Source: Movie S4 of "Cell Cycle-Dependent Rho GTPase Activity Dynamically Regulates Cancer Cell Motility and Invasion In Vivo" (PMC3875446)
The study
The authors implant human cancer cells in immunocompromised NOD/SCID mice and use intravital multiphoton microscopy to follow how the cells move inside living, anaesthetised animals. One gene they test is ARHGAP11A, predicted from its sequence to encode a Rho GTPase-activating protein; Rho family proteins are regulators of the cytoskeleton.

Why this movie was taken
It compares two versions of the HCT116 human colon cancer line in the same subcutaneous tumour and the same field of view. Control cells express EGFP (green). Cells in which ARHGAP11A is stably reduced by shRNA (line SH#1) express DsRed2 (red). Here the colours mark cell identity only; they do not report cell cycle stage or protein activity. Single merged panel, excitation 940 nm, 20x objective. The printed clock (h:min:s) runs from 00:00:00 to 07:00:00; playback is 900x real time. The interval between acquired images is not stated, and many file frames are repeats. Scale bar 50 µm.

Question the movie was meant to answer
How do control and ARHGAP11A-knockdown cells compare in their movement within a living tumour?

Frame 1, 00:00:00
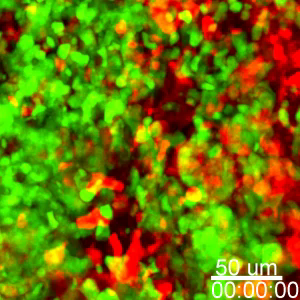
Two versions of one colon cancer line share a living tumour, so control cells (EGFP) and ARHGAP11A-knockdown cells (DsRed2) meet similar surroundings of neighbours, matrix and host tissue. A tumour cell moves by pushing out its front with actin, gripping its surroundings and pulling up its rear with actomyosin. Rho proteins coordinate these steps by switching between a GTP-bound active state and a GDP-bound inactive one. A RhoGAP speeds GTP hydrolysis and so turns its target off. If ARHGAP11A works as predicted, its loss should leave some Rho protein active for longer. That could favour contraction over protrusion and slow the cells, but contraction also powers squeezing through tissue, so the outcome must be measured.

At the start the tumour is densely packed but unevenly mixed: control cells dominate one flank, knockdown cells the other, and they intermingle between. Most control cells are rounded or polygonal, while a few knockdown cells beside a sparsely labelled gap, perhaps stroma or a vessel, are elongated with blunt extensions. Shape alone does not show migration. Cells carrying both signals probably reflect overlap in depth or spectral bleed-through, though fusion or engulfment cannot be excluded, so single-signal cells will be the safest to follow.

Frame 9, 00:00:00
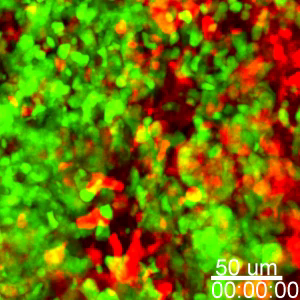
Neither the control nor the ARHGAP11A-knockdown cells have moved or changed shape, because no time has passed for the tumour: the clock still reads 00:00:00 and the same image is being repeated. The stillness is therefore not evidence that either population is immobile, and it says nothing yet about whether losing this predicted RhoGAP slows cells or speeds them up. The elongated knockdown cells beside the sparsely labelled gap keep exactly the same extensions, so whether these are active protrusions or fixed shapes imposed by the surroundings remains open. Cancer cells crawling through tissue in other intravital studies often cover only micrometres to tens of micrometres per hour, so a real difference should emerge over many minutes to hours, as single cells change position relative to their neighbours.

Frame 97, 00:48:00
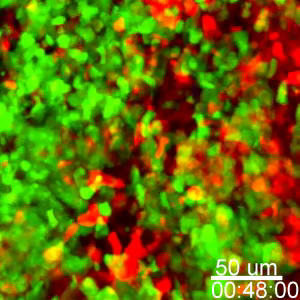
Individual tumour cells are now crawling past largely stationary neighbours, and the clearest movers are control cells. The fastest begins as a rounded cell near the upper gap: it stretches by 6 minutes and by 12 minutes has left its place and lies about 17 µm away, well over 1 µm per minute. It gains a few more micrometres by 24 minutes beside knockdown cells, then leaves view. Below it, between 12 and 24 minutes, a bright control-cell cluster sends out a tapered extension, and by 30 minutes a separate elongated cell lies roughly 15 µm from the cluster centre. Actin-driven protrusion followed by rear contraction would explain both sequences, although the second cell may have slid out from beneath the cluster.

Nearby, a control cell lengthens and shifts across a double-signal cell, whose overlapping signals partly separate into single ones; this supports overlap in depth over fusion there.

Knockdown cells are not all immobile: an elongated one appears early beside the lower cluster, by extension or entry from another depth. Yet the forked knockdown cells barely change, so their blunt extensions are not driving travel. Reduced ARHGAP11A may favour contraction without progress, but these few cells cannot establish a difference.

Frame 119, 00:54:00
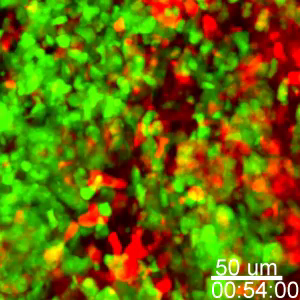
Over these six minutes, most tumour cells hold their places among their neighbours, and the few changes are adjustments of single cells rather than collective flow. Beside the right edge of the upper gap, a patch of control signal next to a short oval control cell disappears. The oval itself had the same place and shape at 42 minutes, before the patch appeared, so it has not taken a step: a brief protrusion was withdrawn, or another control cell passed through the imaged depth.

An elongated knockdown cell at the edge of the sparsely labelled gap lengthens its free tip by roughly 2 µm while its base stays put. Protrusion may therefore persist despite reduced ARHGAP11A, and the cell has yet to show that it can bring its rear forward. The forked knockdown cells keep their shape, again without travel. Such brief events cannot separate the speeds of the two populations; sustained displacement of whole cells is the test.

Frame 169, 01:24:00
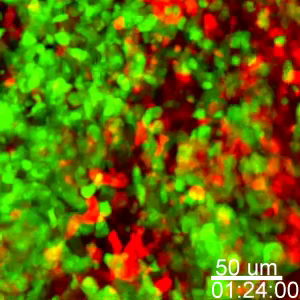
Two control cells now travel as whole bodies on the flank dominated by knockdown cells, the sustained displacement that earlier steps lacked. One slender control cell slides lengthwise past a knockdown cell, covering roughly 20 µm in 30 minutes: it advances slowly, pauses, then moves fastest in the last 12 minutes and ends rounded. A second control cell shifts more than 10 µm the same way. Adjacent knockdown cells barely move, which argues against tissue drift and suggests the two share an easy path, perhaps a matrix fibre or cleft. The spurt and rounding fit actomyosin pulling the rear forward, though tilting in depth could also shorten the profile.

Knockdown cells remain deformable: beside the lower cluster, one reshapes between 60 and 66 minutes, and its tip extends about 4 µm toward a rounded control cell while the cell stays among the same neighbours. The forked cells keep their place. Protrusion therefore seems to survive ARHGAP11A reduction, and turning it into travel may be what fails, but too few cells have moved to decide.

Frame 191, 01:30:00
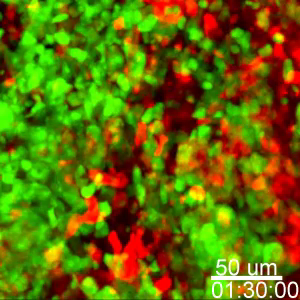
Control cells are still the ones changing places, again on the knockdown-dominated flank, while most of the tumour holds still. A control cell that had overlapped an elongated knockdown cell appears to slide off it, ending about 10 µm away and leaving the knockdown cell in place with its own signal. Nearby, another control cell moves about 7 µm toward the edge of the imaged area, and the notched control-cell group beside it becomes a slanting, elongated body. Such steps within six minutes suggest brief actomyosin-driven bursts rather than steady crawling. With no intermediate image, a cell rising from another depth could look the same.

The rounded control cell that had just spurted advances only about 2 µm and now overlaps the knockdown cell beside it, which probably explains its double signal.

A pointed knockdown signal sharpens near these movers, by protrusion or by control cells uncovering it. The forked knockdown cells stay unchanged. The contrast now favours control cells, but only in this neighbourhood.

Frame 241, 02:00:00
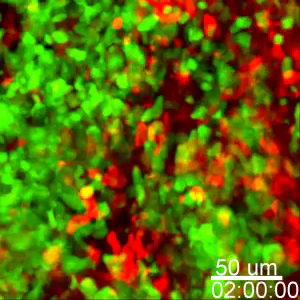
Control cells keep crawling, and now one does so beyond the knockdown-dominated flank. A tall control cell above and beside the upper gap gradually shifts its body about 7 to 9 µm away from the gap as its trailing end fades, consistent with a protruding front and actomyosin raising the rear, though tilting in depth is possible. At the gap's lower edge, another control cell extends about 5 µm within six minutes, then holds that tapered shape with its base fixed: protrusion without travel also occurs in control cells. In the knockdown-dominated corner, control cells again rearrange, but crowding prevents certain tracking.

Knockdown cells mostly reshape in place. The one by the lower cluster narrows and bends, while the round control cell at its end gains knockdown signal from about 1:42 onward. A tip sliding over or under it would explain this better than fusion, though engulfment remains possible. The large forked group keeps its base, but its broad central arm splits into two slender ones, either two cells drawing apart or one branching. Control cells still appear more mobile, but extension alone does not distinguish the populations.

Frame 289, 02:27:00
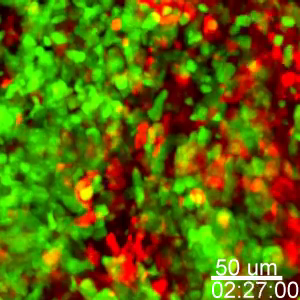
Knockdown cells are now travelling too, so my earlier idea that reduced ARHGAP11A lets cells protrude but blocks travel looks too strong. On the control-dominated flank, a small knockdown cell advances about 17 µm in 27 minutes past stationary control neighbours, its signal mixing with theirs as it crosses them.

The knockdown cell by the lower cluster also moves its mass forward. Between 2:06 and 2:12 its signal spreads around the round double-signal cell, its middle narrows and its far end shortens by several micrometres; by 2:27 the ring reaches the knockdown signal beyond. Actomyosin squeezing the body forward past an obstacle would fit, so rear retraction probably survives the knockdown. The ring makes wrapping or engulfment more plausible than before, though a cell lying over another could look the same.

The control cell at the upper gap's lower edge now brings up its base, shifting roughly 6 µm and completing its earlier extension. The forked knockdown cells stay put. Any difference may lie in how often or how far cells move.

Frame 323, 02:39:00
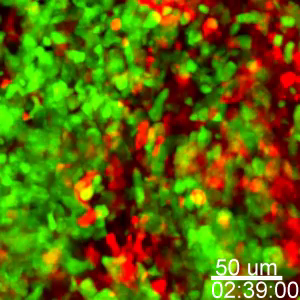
Both populations remain motile. The small knockdown cell on the control-dominated flank advances another 5 µm or so in 12 minutes, past control neighbours that hold still. Its knockdown signal becomes purer as it clears them, so its earlier mixed signal was probably overlap in depth. Movement sustained over nearly 40 minutes shows that reduced ARHGAP11A does not abolish migration, though some residual protein may remain.

By the lower cluster, the knockdown ring opens on one side into a crescent, which weakens complete engulfment. A thin bridge still joins it to the knockdown body beyond, whose outer end shortens slightly and rounds up. One cell squeezing past an obstacle, with actomyosin gathering its rear, would look like this, but so would two touching cells.

On the knockdown-dominated flank, a bent control cell straightens and reaches about 6 µm farther. Part of its former arm persists, so this is extension, or two cells separating, rather than proven travel. The forked knockdown cells stay put.

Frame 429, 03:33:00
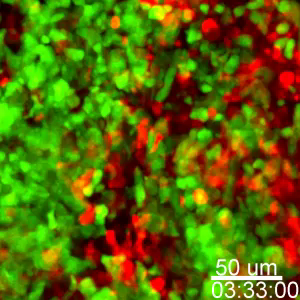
Both populations now produce travelling cells. The elongated control cell in the upper gap moves lengthwise about 18 µm in 54 minutes, slowly at first and fastest between 3:15 and 3:27. Both ends shift and it stays slender, so this is migration, probably guided by a fibre or cleft. Behind it, a stationary elongated knockdown cell grows a bulging tip from 2:57; by 3:21 this has separated as a compact knockdown cell, which follows the control cell. It was probably crawling over its neighbour, though division or shedding is possible. On the knockdown-dominated flank, a control cell slides off one knockdown cell and across another, covering roughly 25 µm between 2:57 and 3:27.

The small knockdown cell on the control-dominated flank covers about 10 µm, over half in the first 12 minutes, then slows and dims among control cells, perhaps sinking beneath them.

By the lower cluster, the knockdown crescent gathers to one side and the double-signal area shrinks, supporting overlap over engulfment. The forked group keeps its base, but one of its slender arms thins to a dim thread. Mobility varies widely within the knockdown population.

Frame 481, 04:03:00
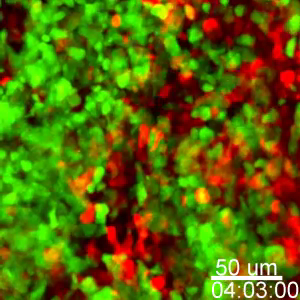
Control and knockdown cells now travel the same route in single file, at similar speeds. The slender control cell in the upper gap keeps its heading: it moves about 27 µm, swings its front sideways and shortens, fastest after 3:51. The first knockdown cell follows for about 35 µm and ends among control cells, its newly mixed signal probably overlap. A second knockdown cell leaves the tip of the same stationary elongated one by 3:45 and follows about 27 µm. Two departures from one spot suggest cells crawling over that neighbour along one path, though late separation after division is possible.

Their order and shared direction, past still neighbours, suggest a common fibre or cleft. In mammary tumours, streaming cells use thin collagen fibres, and carcinoma cells on artificial fibres move at about 1.2 µm per minute [PMC8234170]. The roughly 1 µm per minute here is similar, and active crawling is far likelier than blood flow. Reduced ARHGAP11A therefore still permits persistent, fast travel; the track may set speed more than this predicted RhoGAP does. The forked knockdown cells keep their base, so how many cells move still matters.

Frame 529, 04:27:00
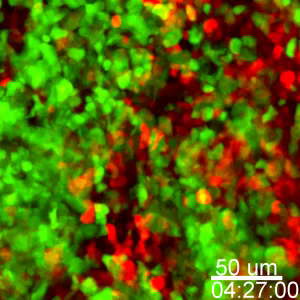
The mixed file leaving the upper gap keeps its order and heading, so knockdown and control cells still share a route. Its leading control cell advances about 6 µm and changes from slender to broad and rounded. The first knockdown cell follows for about 10 µm and regains an almost pure signal, confirming that its mixed signal was overlap. The second moves about 15 µm, mostly between 4:09 and 4:21, then slows as it closes on the control cells. Bursts and pauses suggest cycles of actin protrusion and actomyosin contraction, probably limited by crowding ahead. Reduced ARHGAP11A has not stopped these cells from persisting.

Toward the knockdown-dominated flank, a control cell moves about 10 µm, and its briefly mixed signal resolves into a control front with knockdown signal behind, again favouring overlap. Nearby, control signal fills a dark space by about 4:15, by spreading or rising from another depth. The forked knockdown cells stay put, so this file shows what knockdown cells can do, not how many do it.

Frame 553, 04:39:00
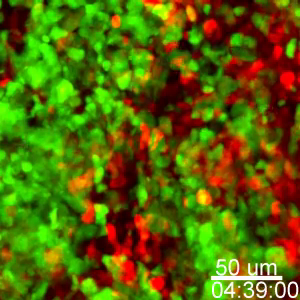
The mixed file is now crowding together: its rear knockdown cell keeps crawling while the cells ahead almost stall. The rear cell advances roughly 7 to 9 µm in 12 minutes. By 4:33 its front overlaps a control cell while a strong knockdown signal remains behind, and by 4:39 this trailing part has cleared the gap. Front advance followed by rear withdrawal fits actin protrusion and then actomyosin contraction, both still possible with reduced ARHGAP11A. Its newly mixed signal is probably overlap again. The knockdown cell ahead gains only about 2 µm.

On the knockdown-dominated flank, a control cell withdraws its lower end and rounds up about 4 µm nearer the edge of the imaged area by 4:33, then stops. Farther down that flank, a compact control cell becomes irregular, and by 4:39 most of its signal lies roughly 8 µm farther along the column of cells, with a small piece left behind. The total signal does not fall, so an advancing front with a trailing remnant, or two cells separating, fits better than death. The forked knockdown cells stay in place.

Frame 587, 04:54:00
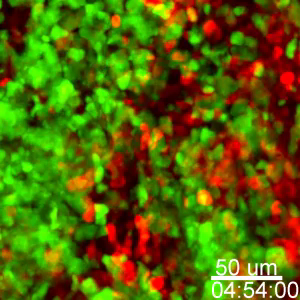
A control cell on the knockdown-dominated flank is the clearest mover, while most cells of both populations hold their places. By 4:48 a compact control cell appears just below an elongated knockdown cell, as the control signal farther down the same column weakens. By 4:54 its body has moved about 7 µm, leaving its former place, and overlaps the end of that knockdown cell. Both signals lie side by side there, so crossing in depth explains the mixture better than fusion. It is probably the control cell that had begun to advance up this column: that would mean about 17 µm in nine minutes, near 2 µm per minute, while the small piece left behind stays put. Such a burst fits actomyosin-driven crawling, although a second cell rising from another depth is possible.

The mixed file advances little, consistent with crowding, and the forked knockdown cells stay put. This adds a control-cell step, but not a rate for either population.

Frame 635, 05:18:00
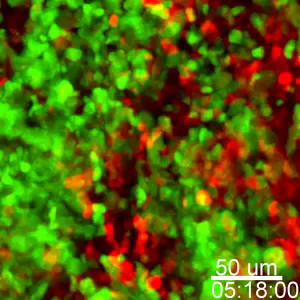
Control cells use the knockdown-dominated flank's column one after another, which suggests that this is an easy path. The control cell that overlapped the elongated knockdown cell crosses it and emerges about 10 µm beyond by 5:00, leaving the knockdown signal behind. This confirms overlap. It gains another 2 to 3 µm by 5:06, then becomes compact and stalls near other control cells: an actomyosin-driven burst, probably ended by crowding. By 5:06 another control signal brightens lower in the column; it advances roughly 7 µm by 5:18 and bends around a dim, rounded body. A matrix fibre or cleft could guide both, though the second also seems to rise into the imaged depth.

A knockdown cell, probably the rear one in the mixed file, creeps about 6 µm off a control cell and closes on the knockdown cell ahead, its signal becoming purer. Knockdown cells thus still advance, here more slowly, but crowding may explain that. The forked cells stay put.

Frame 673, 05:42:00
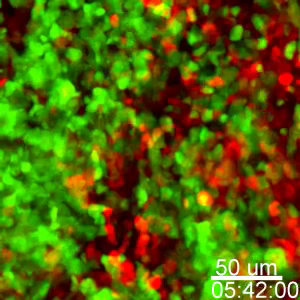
A knockdown cell leaves the forked group by the lower gap. The group's outer arm sends its front about 10 µm forward, reaching a control cell of the lower cluster by 5:30. By 5:36 its opposite end has drawn away from the shared base by about 9 µm, leaving an hourglass-shaped cell. Protrusion followed by actomyosin pulling in the rear would explain this, both despite reduced ARHGAP11A, although the new front could include another cell. Beside it, the lower-cluster knockdown body's lower end withdraws about 6 µm while the control cell flattens.

Another knockdown cell makes a short burst beside the upper gap. Its signal first mixes with that of a small control cell by 5:30. By 5:36 it emerges about 5 µm farther on, brighter and nearly pure, so the mixing was overlap; then it stalls.

Control cells show the same burst and pause in the easy column. The bent one leaves the dim body, moves about 7 µm by 5:30 and rounds up against a knockdown cell. Probably the earlier stalled leader advances about 6 µm, mostly by 5:24, so its stall was a pause.

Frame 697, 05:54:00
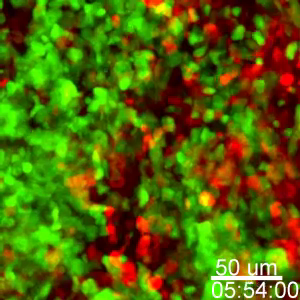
A knockdown cell resumes crawling between the upper gap and the knockdown-dominated flank, probably the one that had just stalled. It moves about 6 µm away from the gap, past nearly still control neighbours. By 5:48 its body has shifted and shortened into an oval; by 5:54 a tapered tip reaches out again along its heading. This fits a cycle of actomyosin gathering the rear followed by new actin protrusion, so reduced ARHGAP11A spares both phases in this cell.

Control cells advance in the easy column at similar speed. One slides about 4 to 5 µm off the end of a knockdown cell by 5:48, leaving that cell in place, then pauses. After 5:48, the cell ahead elongates and shifts about 5 µm, and control signal appears behind, either a following cell or one rising from another depth.

The knockdown cell that separated from the forked group pauses beside its control neighbour, moving about 1 µm, and a thin arm still attached to the group's base fades. Moving cells of both types thus look alike here; how many move, and how often, remains uncounted.

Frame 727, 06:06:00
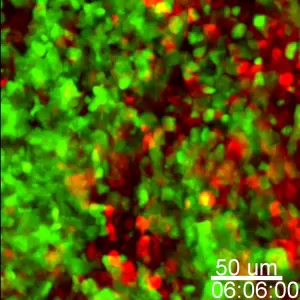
A knockdown cell makes one of the largest single steps so far, going the way its tip pointed in the last note. By 6:00 its body has left its place, uncovering dim control signal, and a compact knockdown signal lies about 13 µm along that heading, beside a nearly still elongated knockdown cell. Protrusion followed by actomyosin pulling up the rear would do this, at about 2 µm per minute, so reduced ARHGAP11A does not cap speed in this cell; one cell sinking as another rises is less likely. It then stalls against its neighbour, and its purer signal again fits overlap.

Control cells also advance. Toward the edge of the imaged area, one appears to move about 7 to 9 µm by 6:00, uncovering a knockdown cell, then a similar distance before rounding up, although a dim cell already there may have brightened instead. In the easy column, another gains about 4 µm and tapers forward. The last thin thread of the forked knockdown group disappears by 6:00, by retraction or by leaving the imaged depth, while the group's remaining bodies hold their places, so mobility still varies within that population.

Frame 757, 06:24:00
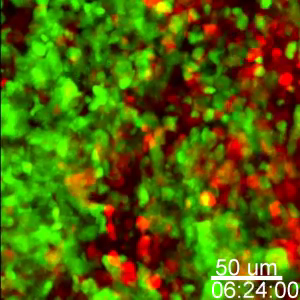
A knockdown cell makes a two-step advance on the knockdown-dominated flank, probably the one that had just stalled against its elongated neighbour, so that stall was a pause. It holds still until 6:12, then moves about 6 to 8 µm by each of 6:18 and 6:24, turning toward the edge of the imaged area and passing a small, nearly still control cell. Its signal becomes mixed, probably by overlap. At about 1 µm per minute, this again shows brisk crawling despite reduced ARHGAP11A.

The control cell below bursts first. By 6:12 it moves about 5 µm, changes from tapered to round and leaves a thin trailing thread, then stops. Actomyosin pulling up the rear, with a remaining adhesion drawn out behind, would explain this.

Farther along, a control cell shifts about 8 µm the same way, and another bright control cell appears at the limit of the imaged area by 6:24, by travel or by rising in depth. The knockdown bodies left by the lower gap hold their places. Moving cells of both populations thus look alike; any difference would lie in how often cells move, which remains uncounted.

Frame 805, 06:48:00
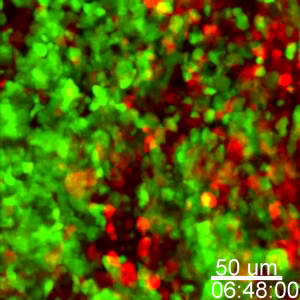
Travel slows in both populations, and cells mostly reshape in place. On the knockdown-dominated flank, the knockdown cell that probably made the recent two-step advance holds its place, and by 6:36 its signal is brighter and purer, again favouring overlap over fusion. Nearer the edge of the imaged area, another knockdown mass gradually narrows on one side and shifts about 3 µm outward, exposing more of a small control cell. Actomyosin retraction could do this, so could part of the mass sinking.

Control cells also change. The bright one at the limit of the imaged area mostly leaves view, fitting continued travel or sinking. A control extension now bridges several micrometres from the bright cluster toward a knockdown cell at the upper gap's edge, without clear body movement.

On the control-dominated flank, the large mixed-signal group draws in its tapered lower end and rounds by 6:36, but overlap hides which cells retract. The knockdown cells by the lower gap hold their places. Slow, shape-changing phases thus occur in both populations, so a speed comparison must include pauses as well as bursts.

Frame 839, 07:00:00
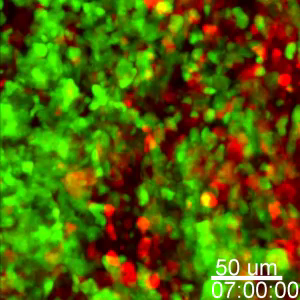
The tumour ends in a quiet phase: over these last 12 minutes neither control nor knockdown cells clearly travel, and the changes are small adjustments of cell edges. At the upper gap, the control extension that had bridged toward a knockdown cell persists at nearly the same strength, with only its tip changing shape, and the knockdown cell still faces it. It is a protrusion held without body travel, perhaps exploratory or adhering to that neighbour. On the knockdown-dominated flank, the knockdown mass near the small control cell narrows further into a slanting streak, consistent with continued actomyosin retraction.

The knockdown bodies by the lower gap keep their final places. They are what remains of a forked group whose arms thinned and from which one cell crept away, while other knockdown cells crawled about as briskly as control cells. Reduced ARHGAP11A therefore does not abolish protrusion, rear retraction or travel here. Any effect on the fraction of cells moving, or on average speed, needs every cell followed, including dim and overlapping ones; my selected movers cannot supply it.

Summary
Two versions of one colon cancer line share a crowded living tumour. The cells appear to crawl by pushing out actin protrusions and pulling up the rear with actomyosin, probably under Rho control, though the markers report only identity. Most cells of both populations stayed near their neighbours while a minority moved in bursts with pauses.

Until about 2:00 the clearest travel was by control cells: one moved about 17 µm in the first 12 minutes and another roughly 20 µm between 0:54 and 1:24. From 2:00 a small knockdown cell crossed control cells. By 3:21, and again by 3:45, a knockdown cell left the tip of a stationary one, and both followed a slender control cell out of the upper gap in single file at similar speeds, then crowded and slowed. Further bursts in both populations came between 4:39 and 6:24, before a quiet end.

The forked knockdown group slowly came apart. Its broad arm split by 2:00 and thinned, and between 5:18 and 5:36 its outer arm extended about 10 µm, released its base and became a separate cell. Mixed signals often separated as cells passed, so most were probably overlap in depth.

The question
The movie answers partly. Both populations can migrate. Knockdown cells travelled about 35 µm and 27 µm in the file between 3:33 and 4:03, and one moved about 13 µm between 5:54 and 6:00, matching the faster control cells. Reduced ARHGAP11A therefore does not abolish migration or impose an obvious speed limit. Following bright single-signal spots (about 420 control and 270 knockdown tracks) shows no slowing: median displacement over 30 minutes is about 0.7 µm for control and 0.8 to 0.9 µm for knockdown spots, and shifts above 5 µm are at least as frequent in knockdown spots. In the first two hours the frequencies are about equal, so the impression that control cells move more often is not supported. This comparison is coarse: most shifts are close to measurement error, dim and overlapping cells are missed, and the populations occupy different regions. It cannot exclude a modest effect. Later work in other cells found that ARHGAP11A acts on RhoA, and argued that both too much and too little RhoA activity impairs migration [PMC11467045].

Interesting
1. Control and knockdown cells followed one another from the upper gap, and control cells reused a column on the knockdown-dominated flank. Tissue tracks may override intrinsic differences; streaming mammary tumour cells use thin collagen fibres [PMC8234170]. I am fairly sure of the shared routes, but not of their cause. Second-harmonic imaging of collagen plus vessel labelling would test this.

2. A compact double-signal body shifts only about 6 to 8 µm in seven hours, part of it probably with its neighbours. Its signals start intermixed and, mainly after 3:00, draw apart until a knockdown part lies beside the mixed part. Two adherent or overlapping cells now seem likelier than fusion. Entosis, driven by Rho and actomyosin in the inner cell elsewhere [PMC12524069], is not excluded; depth stacks with membrane and nuclear labels would decide.

3. The forked knockdown group lost its arms, and its remnants became rounder or shorter. One arm's departure shows that an apparently anchored cell can start to move after hours. Excess contractility is possible for the rest, but so are division, separation or changing depth; DsRed2 dimming alone is too small to explain the loss. Rho-activity sensors, ROCK inhibition, a second shRNA and rescue would test it.

